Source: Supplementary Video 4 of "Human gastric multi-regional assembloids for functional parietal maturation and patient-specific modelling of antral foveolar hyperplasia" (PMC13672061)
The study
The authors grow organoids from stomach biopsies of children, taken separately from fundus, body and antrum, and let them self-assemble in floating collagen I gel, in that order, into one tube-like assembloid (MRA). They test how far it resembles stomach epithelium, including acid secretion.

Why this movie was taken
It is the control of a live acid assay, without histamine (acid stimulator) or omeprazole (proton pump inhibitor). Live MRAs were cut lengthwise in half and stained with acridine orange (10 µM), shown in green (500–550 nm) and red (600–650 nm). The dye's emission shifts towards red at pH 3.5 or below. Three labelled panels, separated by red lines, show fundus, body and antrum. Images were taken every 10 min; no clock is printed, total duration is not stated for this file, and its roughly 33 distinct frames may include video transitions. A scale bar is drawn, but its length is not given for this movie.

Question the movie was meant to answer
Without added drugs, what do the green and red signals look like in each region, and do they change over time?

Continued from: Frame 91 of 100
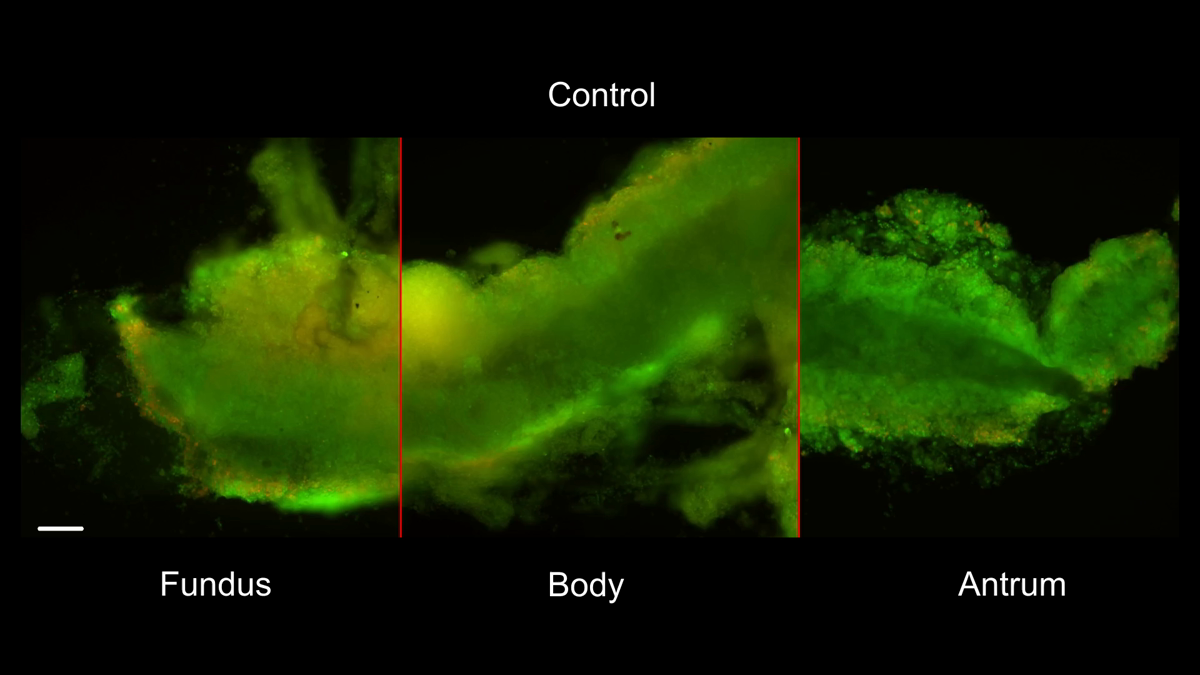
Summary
The assembloid joins fundic, body and antral epithelium in one tube. In the stomach, parietal cells of fundus and body secrete acid through the H⁺/K⁺-ATPase, and histamine stimulates them. Acridine orange accumulates in acidic spaces and shifts to longer wavelengths.

At frame 1, the fundic interior and the body's fundic end already carry mixed signal, while the antrum is mainly short-wavelength. At frame 23 long-wavelength signal rises about 1.7-fold across the whole body panel, including loose strands, then drifts partly back by frame 91. The fundic interior rises briefly at frame 23 and returns to its starting balance.

The steadiest change is at the fundus's outer cut margin. Its long-to-short ratio climbs from about 0.44 to 0.75 while tissue just inside stays near 0.45 from frame 9, and the thin edge becomes a broad, speckled band. Acid-shifted spots become distinct along the antral margins by frame 51 and persist. Antral brightness jumps in both channels at frame 58 and only partly reverses.

Each panel is a short series of held images: seven for fundus and body, eight for antrum. At 10-minute spacing that is about 60 and 70 minutes, and the panels are not exactly aligned in time.

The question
Largely answered as description. Without added drugs, the fundus shows a diffuse mixed interior, the body a mixed patch at its fundic end, and the antrum mostly short-wavelength signal with marginal spots. The signals do change. The fundic margin shifts progressively; the body steps up and drifts back; the antrum loses long-wavelength signal at first, then regains some, without regaining its first balance. No region shows a sustained, tissue-wide shift toward acid signal. Near-uniform scaling suggests that exposure, illumination or display explains much of the body and antral changes. In the paper's histamine movie, the whole-fundus ratio rises from about 0.44 to 0.74, mostly in the first images, whereas here it starts and ends near 0.65. That direction fits stimulated acidification, but each is one piece with unknown display scaling, and there is no calibrated pH. Some basal signal would not be surprising: isolated human acid-secreting glands show background acid accumulation, which histamine raised about 2- to 4-fold (PMC514546).

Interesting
1. The fundic margin gains acid-shifted specks without stimulation. Marginal cells may be developing lysosomal stress or dying after cutting, perhaps helped by light, which damages acridine orange-loaded lysosomes (PMC10459729). A speckled, acid-shifted fundic margin also appears in the histamine and the histamine-plus-omeprazole movies, so an actively pumping H⁺/K⁺-ATPase is not its likeliest cause. I am fairly sure of the change, less of its cause, because focus also shifts. Z-stacks with lysosomal, caspase and membrane-integrity dyes, bafilomycin, and an unilluminated piece would test this.

2. The antral upper wall looks broader and more granular from about frame 51, and the neighbouring piece's edge becomes lobed and spreads. The dark central space does not clearly narrow. Cut tissue may be curling, relaxing or loosening cells. My confidence is low to moderate, as focus and brightness alter apparent thickness. Three-dimensional imaging with a membrane marker, with and without myosin inhibition, could separate these.

3. The strongest mixed signal stays at the body's fundic end, but it rises and falls with the whole panel. Thick tissue that traps dye and scatters light explains this at least as well as concentrated parietal cells. Confidence in a parietal cause is low. Optical sectioning, H⁺/K⁺-ATPase staining of the same piece, and omeprazole during ratiometric pH imaging with fixed exposure would distinguish them.

